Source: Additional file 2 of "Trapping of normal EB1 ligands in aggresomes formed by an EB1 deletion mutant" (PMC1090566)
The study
EB1 is a protein of microtubule tips that binds microtubules, APC and the p150glued subunit of dynactin. The authors express EB1-ΔN2-GFP, which lacks the first 100 amino acids of EB1 and does not bind microtubules directly, in COS-7 cells. Earlier work on fixed cells had found that it forms aggregates near the nucleus; here they characterise these aggregates.

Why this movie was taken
It is part of the basic description of the aggregates in living, transiently transfected cells, 14–18 h after transfection, at 37°C, with no drug treatment described. Green is EB1-ΔN2-GFP, the only marker. Single panel, widefield fluorescence, 40X dry lens, one frame every 5 s; 41 frames, so about 200 s. No clock or scale bar is printed. The caption also describes a second, phase-contrast sequence of the same cells; the first and last frames seen here are both fluorescence, so it is unsure whether that sequence is in this file.

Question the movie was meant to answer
How do the EB1-ΔN2-GFP aggregates look and behave over time in living cells?

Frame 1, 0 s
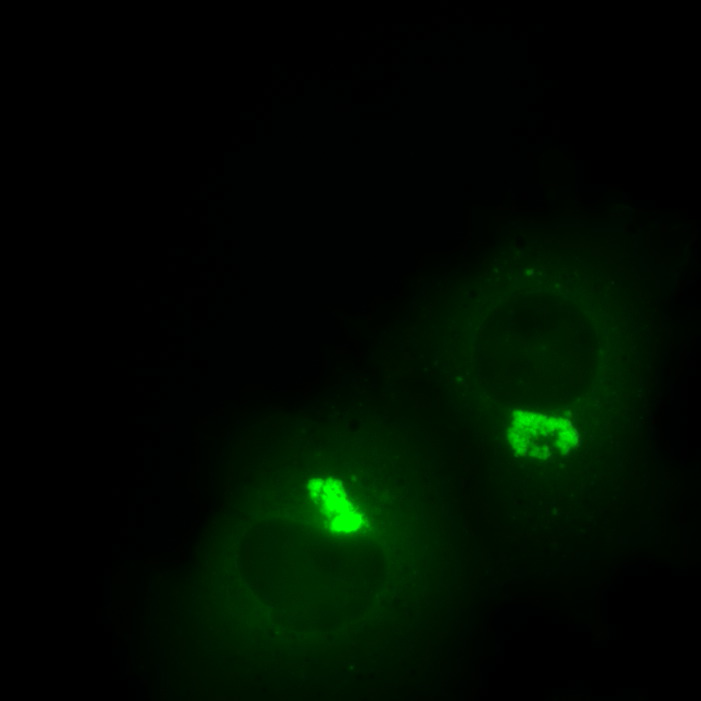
In normal cells, EB1 dimers ride growing microtubule tips: the N-terminal domain grips the lattice, while the C-terminal half dimerises and recruits partners such as APC and p150glued, the dynactin subunit that helps dynein carry cargo toward microtubule minus ends near the centrosome. EB1-ΔN2-GFP has lost most of the microtubule-binding domain but should keep the partner-binding half, so the movie asks what this protein does in living cells once it cannot hold microtubules itself.

Both COS-7 cells have already gathered much of it into one large cluster against the nucleus, where the centrosome and Golgi often sit, though neither is marked here. Each cluster looks like many small granules packed together: one cell's forms a ring around a dim core, the other's an elongated mass with a dense lobe beside the nucleus, too bright to resolve inside. A dilute pool fills the cytoplasm and is weaker over the nuclei, and a few small puncta lie apart from the clusters. No comet-like tips are visible, as expected without direct microtubule binding.

The granules could be protein particles collected by dynein, as in aggresomes, or protein coating a membrane organelle; one frame cannot separate these. Movement of the granules and outlying puncta will show whether the clusters are fixed or dynamic.

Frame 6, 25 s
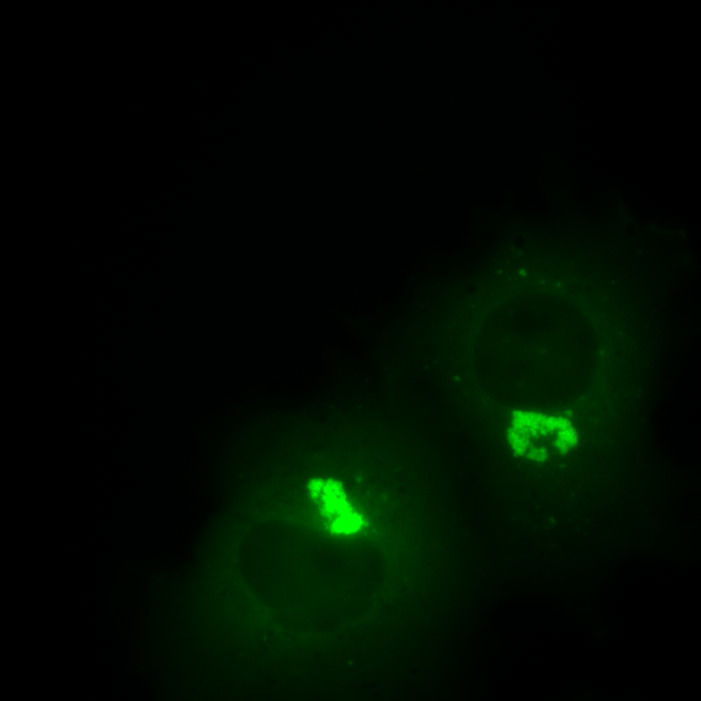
The clusters behave as cohesive structures over these 25 s: each keeps its place against the nucleus and its overall shape, and no punctum visibly joins or leaves. They are not completely rigid, because the lower granules, at the open side of the ring, shift by about 0.3 µm around its dim core (assuming a typical nuclear size), slightly widening the opening. The granules are probably held together or tethered locally, with some freedom to rearrange.

The outlying puncta are more mobile. The brightest one, across the nucleus from the ring, wanders back and forth, including one sideways step of about 1.5 µm between 10 and 15 s, and ends only about 1 µm from where it began. Another beyond the ring's open side moves about 1 µm away from it in the first 10 s, then slows. Motor-driven cargo commonly moves near 1 µm/s in short runs; these steps average at most about 0.3 µm/s, which suits brief, interrupted transport, diffusion or movement with an organelle. Frames 5 s apart could miss short runs, so dynein-driven delivery remains possible but is not seen here. The diffuse pool shows no clear change, so the system looks near steady state on this timescale.

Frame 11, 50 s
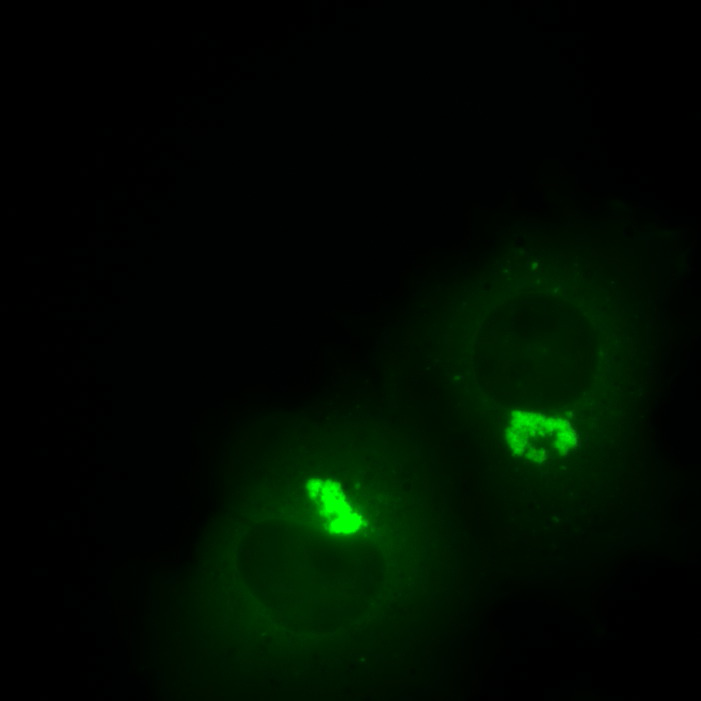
Two outlying puncta make abrupt moves, then pause. The brightest one, across the nucleus from the ring, jumps sideways and outward within the first 5 s, then makes only smaller shifts. A punctum on the far side of the other cell's nucleus steps sideways in the same 5 s and then stays almost in place. Assuming a typical nuclear size, each step covers roughly 2 µm while the nuclei and clusters hardly move, so neither whole-cell movement nor image shift explains it. Short motor-driven runs or movement with a shifting organelle are plausible; a single step cannot exclude diffusion. Neither heads toward a cluster, so this is not evidence of dynein delivery, and their coincidence may be chance. The punctum beyond the ring's open side only drifts slowly.

The clusters keep their place beside the nucleus. The ring's lower granules continue to shift slightly around the dim core, more than the arms beside them. No fusion, splitting or capture is visible, so the granules are probably held together more firmly than the puncta outside.

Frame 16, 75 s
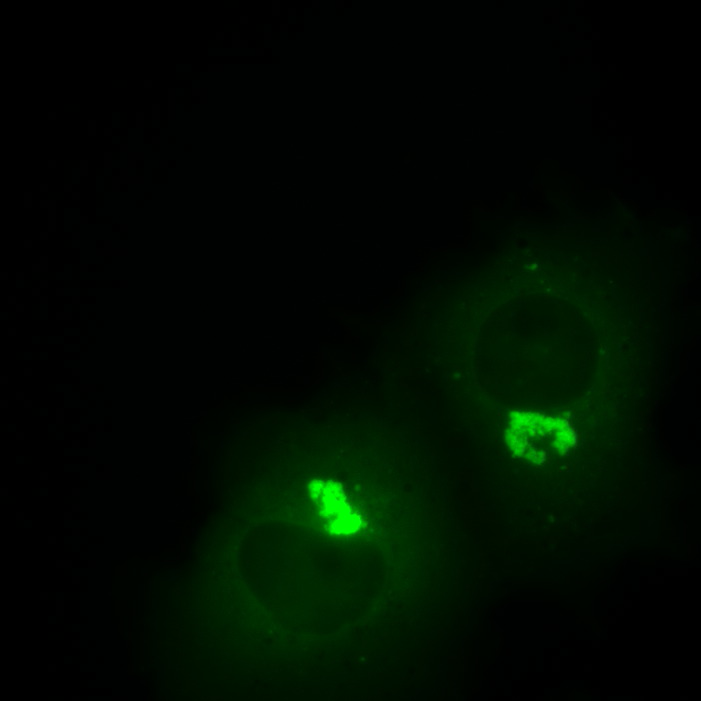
The clusters persist without visibly growing, even with free puncta close by. A small punctum just outside the ring's open side and another beside the elongated cluster stay within a short distance for all 25 s, shifting slightly but neither merging nor escaping. Proximity alone is therefore not enough for rapid capture; these satellites may be tethered nearby, or attached to separate structures. Within the ring, the lower granules shift slightly outward around the dim core, but the overall arrangement holds.

The abrupt jumps of the last interval do not clearly recur. The brightest outlying punctum stays almost in place but is joined at 60 s by a fainter particle close beside it; the pair then blends into one elongated body, so its changing outline probably reflects two neighbours approaching and parting rather than one body turning. A fainter one between it and the nucleus shifts about 1 µm sideways along the nuclear edge, assuming a typical nuclear size, while the punctum beyond the ring's opening creeps sideways by about half a micrometre without fading. Intermittent movement still fits, but no sustained traffic toward the clusters is visible, so this interval does not show how they were assembled.

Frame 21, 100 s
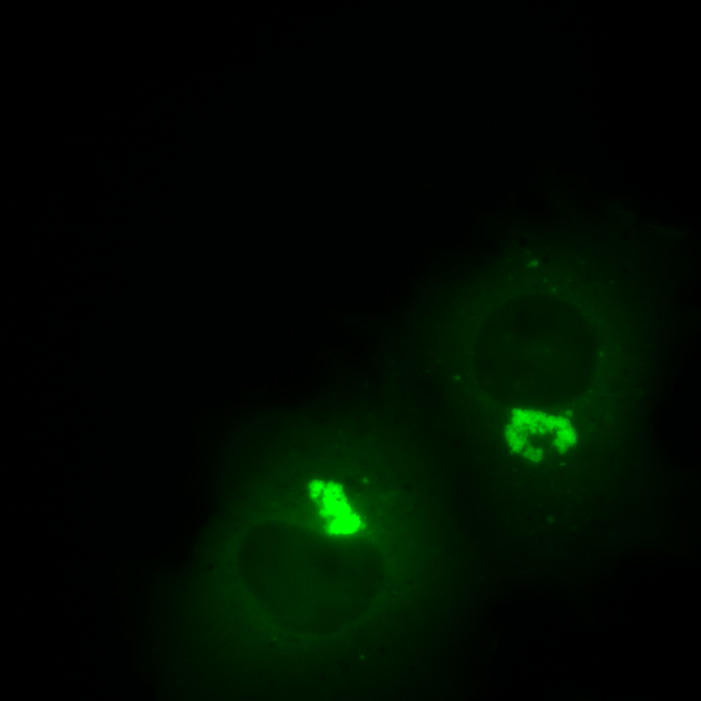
A particle close to a cluster can move away from it. The satellite beside the elongated cluster, which I suggested might be tethered, moves away from both the cluster and the nucleus, with its largest step in the first 5 s and smaller steps after that. Assuming a typical nuclear size, it travels roughly 1–1.5 µm in 25 s, too slow on average for continuous motor transport. Brief motor-driven steps, cytoplasmic movement or diffusion could all explain it. Tethering now looks less likely for this particle, though it was never visibly part of the cluster, so this is not shedding.

The satellite at the ring's opening, by contrast, stays close and shifts about half a micrometre nuclear-ward; the ring shifts slightly the same way, so the two may share a local scaffold. The ring's lower granules also move away from the opposite arm, leaving an opening of about 2 µm. Beside the elongated cluster, a faint streak of EB1-ΔN2-GFP, about 3.5–4 µm long, is now distinct; it could be a thin extension of the cluster or a coated membrane, but the cluster's glare hides any connection. The brightest outlying punctum keeps changing between compact and extended shapes near the same spot. Both clusters keep their overall organisation, with no visible capture or loss.

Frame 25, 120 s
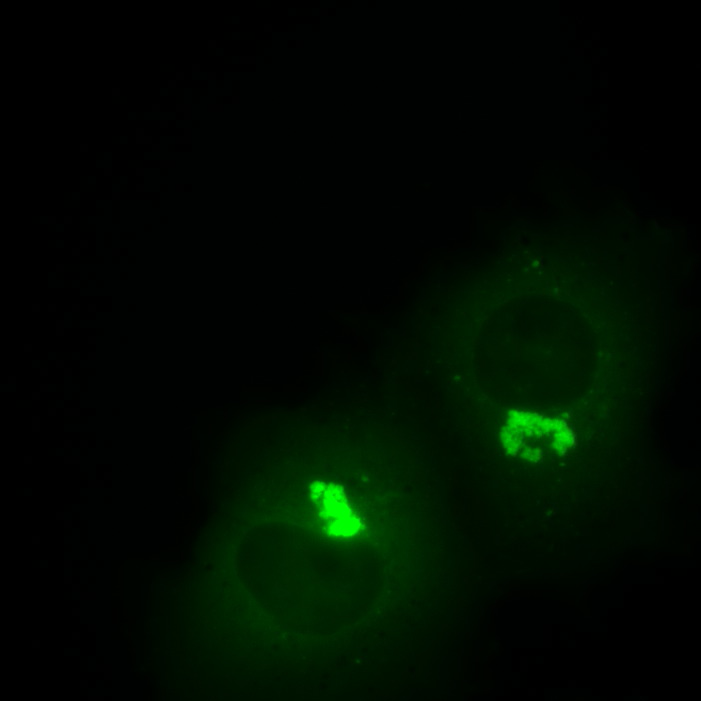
The ring cluster slides along the nuclear edge as a connected body, but not a rigid one. Over 20 s, all its granules and its dim core move the same way while its nucleus hardly shifts sideways; assuming a typical nuclear size, the leading side moves about 0.6 µm and the trailing arm and lower granules only about 0.3 µm, so the ring stretches slightly. This coordinated drift suggests that the granules are bound to each other or to a shared structure through flexible links, and that the ring is not rigidly fixed to the nucleus. The satellite at the ring's opening stays behind, so my suggestion that it shares a scaffold with the ring now looks weaker.

The punctum beyond the opening drifts about 1 µm toward the ring, reversing its earlier direction, but remains well outside. The brightest outlying punctum steps sideways by more than 1 µm in the first 5 s and drifts partly back, and its fainter neighbour is again seen separately. In the other cell, the satellite that had been moving away has nearly stopped, while the punctum across the nucleus steps outward in the last 5 s. These mixed directions fit intermittent or bidirectional movement rather than steady dynein-driven delivery. Both clusters still show no visible capture or loss.

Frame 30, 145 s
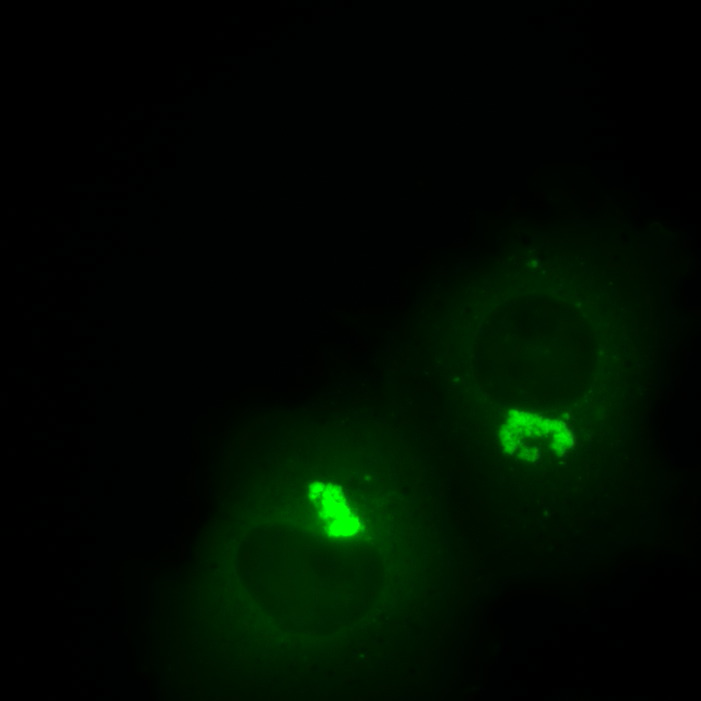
At least one particle now makes a longer run, which suits motor transport better than the small wandering seen so far. In the ring's cell, a faint punctum on the far side of the nucleus, probably the one that shifted along the nuclear edge at 50–75 s, leaves its place and follows the edge for about 15 s, then backs up by about 1.5 µm over 10 s. If it is one particle throughout, it covers roughly a third of a nuclear diameter, perhaps 5–6 µm, at around 0.4 µm/s. The run heads partway around the nucleus toward the ring's side but does not reach it, and the reversal hints at opposing motors or a bidirectional organelle.

Across the other nucleus, the outlying punctum steps back inward, mostly in the first 5 s, undoing its earlier outward move. The ring's collective drift has nearly stopped, and both clusters keep their architecture. The faint streak beside the elongated cluster lengthens further, to roughly 5 µm, as expected if a deformable tubule or thin extension is being pulled out, though two overlapping structures could look the same. A tiny punctum at the edge of that cluster's dense lobe brightens by 140 s; dimmer spots were visible at this edge earlier, so a satellite coming into focus is at least as likely as shedding.

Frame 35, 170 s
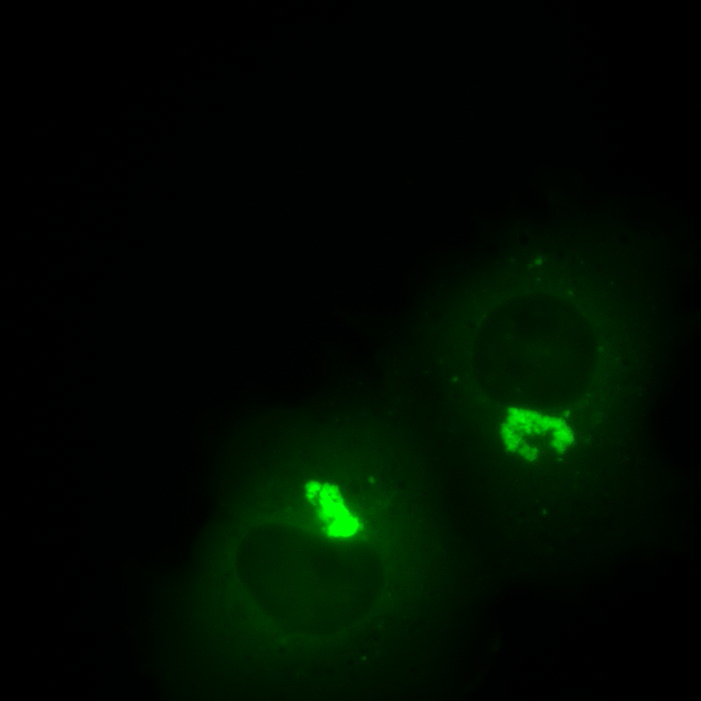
The elongated cluster now pivots: its end farther from the nucleus swings sideways gradually, by a little under half a micrometre assuming a typical nuclear size, while the dense lobe beside the nucleus stays almost still. Its granules therefore stay connected while the cluster turns, perhaps anchored at the nuclear end. The faint streak beside it bends and shortens over the same interval, so it is a flexible structure, or several faint ones rearranging. In the ring, the lower granules swing closer to the arm beside them, while the opening toward the opposite arm widens to about 2.5 µm; local rearrangement continues within a lasting structure.

Outside, movement remains intermittent and bidirectional. At the nuclear edge of the ring's cell, a faint punctum, probably the one that made the longer run, jumps about 2 µm outward and partly back the way it came between 155 and 160 s, then pauses. The elongated cluster's satellite slips slightly inward, then steps farther out. The brightest outlying punctum again separates into a brighter and a fainter particle, as expected for two neighbours rather than one turning body. There is still no clear capture or shedding at either cluster.

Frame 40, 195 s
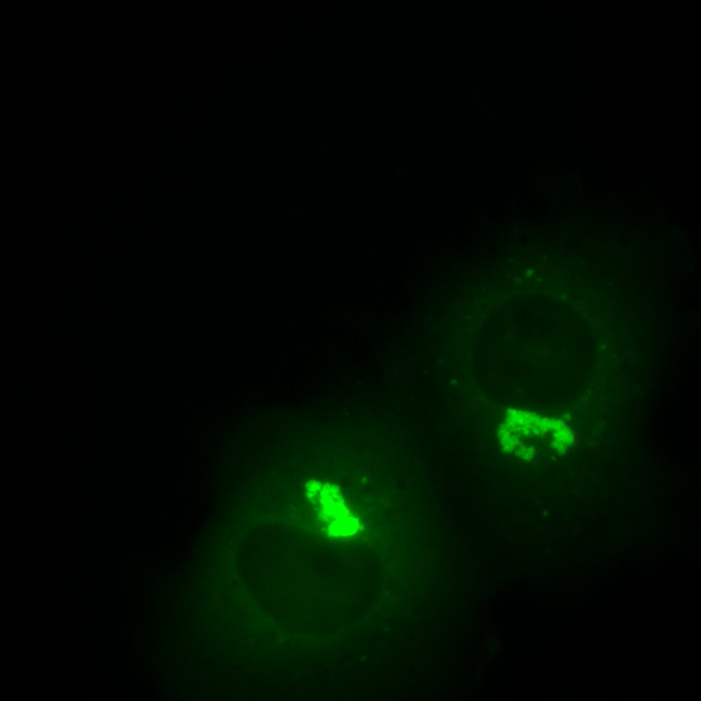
The ring cluster deforms without breaking. The arm on one side of its opening keeps its place, while the opposite side and the lower granules move away from it by roughly half a micrometre, assuming a typical nuclear size. The ring therefore spreads around its dim core, and its opening widens to about 3 µm, making it more of a horseshoe. Links between granules are probably flexible, letting parts of the cluster move separately. The satellite at the ring's opening moves the same way as the lower granules, mostly in one step in the last 5 s, which modestly revives the idea of a local connection; it stays outside. The elongated cluster's pivot has stopped.

Beside the ring, two faint, blurred bodies, each larger than a typical punctum, come to lie almost end to end. They could be membrane organelles carrying some EB1-ΔN2-GFP or out-of-focus aggregates, and neither visibly joins the ring.

Across the nucleus, the brightest outlying punctum moves about 2 µm, gradually and mainly inward, toward the nuclear edge. A tiny neighbour nearly keeps its place, which argues against bulk cytoplasmic flow, but the slow pace does not identify a motor. The elongated cluster's satellite wavers back and forth, ending about 1 µm closer without joining.

Through 195 s, both clusters thus persist as cohesive, deformable assemblies without clear capture or shedding. Their molecular glue, and any membrane content, remain unresolved.

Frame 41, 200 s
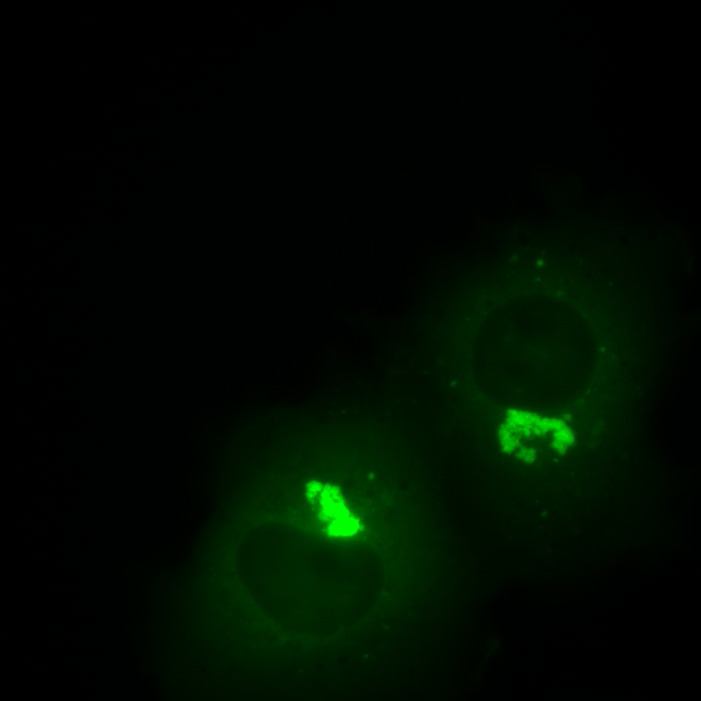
The particles outside the clusters move much faster than the clusters themselves. In the ring's cell, the brightest outlying punctum steps outward and sideways by about 2 µm in 5 s, assuming a typical nuclear size, undoing much of its slower inward move. If it is the same particle, it averages around 0.4 µm/s, which a brief motor-driven run could produce, though one step cannot prove it. A tiny neighbour again stays almost in place, so bulk flow is unlikely. The elongated cluster's satellite also steps away, by about 1 µm, reversing its recent approach.

Both clusters hold their architecture and their place beside the nucleus, with no clear capture or shedding. Over 200 s, EB1-ΔN2-GFP thus forms persistent, flexible perinuclear assemblies beside a sparse population of puncta that move intermittently in both directions. The movie does not show how the clusters formed, whether dynactin binding holds them there, or whether their molecules exchange with the diffuse pool.

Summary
EB1-ΔN2-GFP should keep EB1's partner-binding half without gripping microtubules directly. At 0 s, both COS-7 cells already hold much of it in one large granular cluster beside the nucleus: a nearly closed ring around a dim core in one, an elongated mass in the other. A dilute pool and sparse puncta accompany them, without comet-like tips.

Both clusters persist for 200 s while moving and deforming slowly. The ring opens gradually into a horseshoe as its lower granules move away from one arm: the opening grows from about 1.3 to 3.2 µm (assuming a typical nuclear size), most clearly after 160 s. It also slides along the nuclear edge between 100 and 120 s. The elongated cluster's outer end pivots between 145 and 170 s, and a faint streak beside it lengthens until 145 s, then bends and shortens. The granules are therefore probably flexibly linked.

Puncta move faster, pausing and reversing, with occasional steps of about 2 µm and one longer run of roughly 5–6 µm at 120–135 s. Motors could drive these movements, but no clear capture, shedding or sustained delivery to a cluster is visible.

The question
The movie answers this partly. It clearly shows appearance and short-term behaviour: granular clusters keep their place beside the nucleus and stay in one piece, while most parts shift by about a micrometre or less and the ring's lower granules by about 2 µm. Small separate puncta move intermittently in both directions.

It does not show how clusters form, whether they grow over hours, or whether their molecules exchange with the dilute pool. It cannot tell protein aggregate from coated membrane, or show dependence on dynactin, dynein or microtubules. The study's companion nocodazole movie, in one other cell, shows clusters and puncta almost motionless apart from a slow common drift, so the movements here probably need microtubules. Only two cells are seen, frames 5 s apart may miss short runs, and all 41 frames are fluorescence, with no phase contrast.

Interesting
1. The ring surrounds a persistent dim core, which becomes more widely open to the cytoplasm (0 versus 200 s). The granules may surround the centrosome or another structure that excludes them, or the core may simply be a gap. The core and its opening are clear; its identity is a guess. Staining γ-tubulin and Golgi markers, with correlative electron microscopy, would test this.

2. Each cluster moves cohesively but not rigidly (100–120, 145–170 and 170–195 s). Dimeric EB1 fragments and partners might crosslink the granules (dimerisation is needed for EB partner binding, PMC3765442), or membranes might connect them. I am fairly sure of the movement, unsure of the cause. The faint streak resembles the linear extensions that the captions of companion movies describe, but its attachment is not visible. Photobleaching part of a cluster, p150glued-binding mutants and nocodazole would help separate exchange, crosslinking and microtubule support.

3. Nearby puncta do not visibly join. The elongated cluster's satellite ends farther away, while the ring's satellite ends somewhat closer but still separate (0 versus 200 s). Capture may be rare, or these puncta may differ from cluster granules. Confidence is moderate, given few particles and possible focus changes. Faster three-dimensional imaging with dynein inhibition, and photoactivating puncta, would test this.

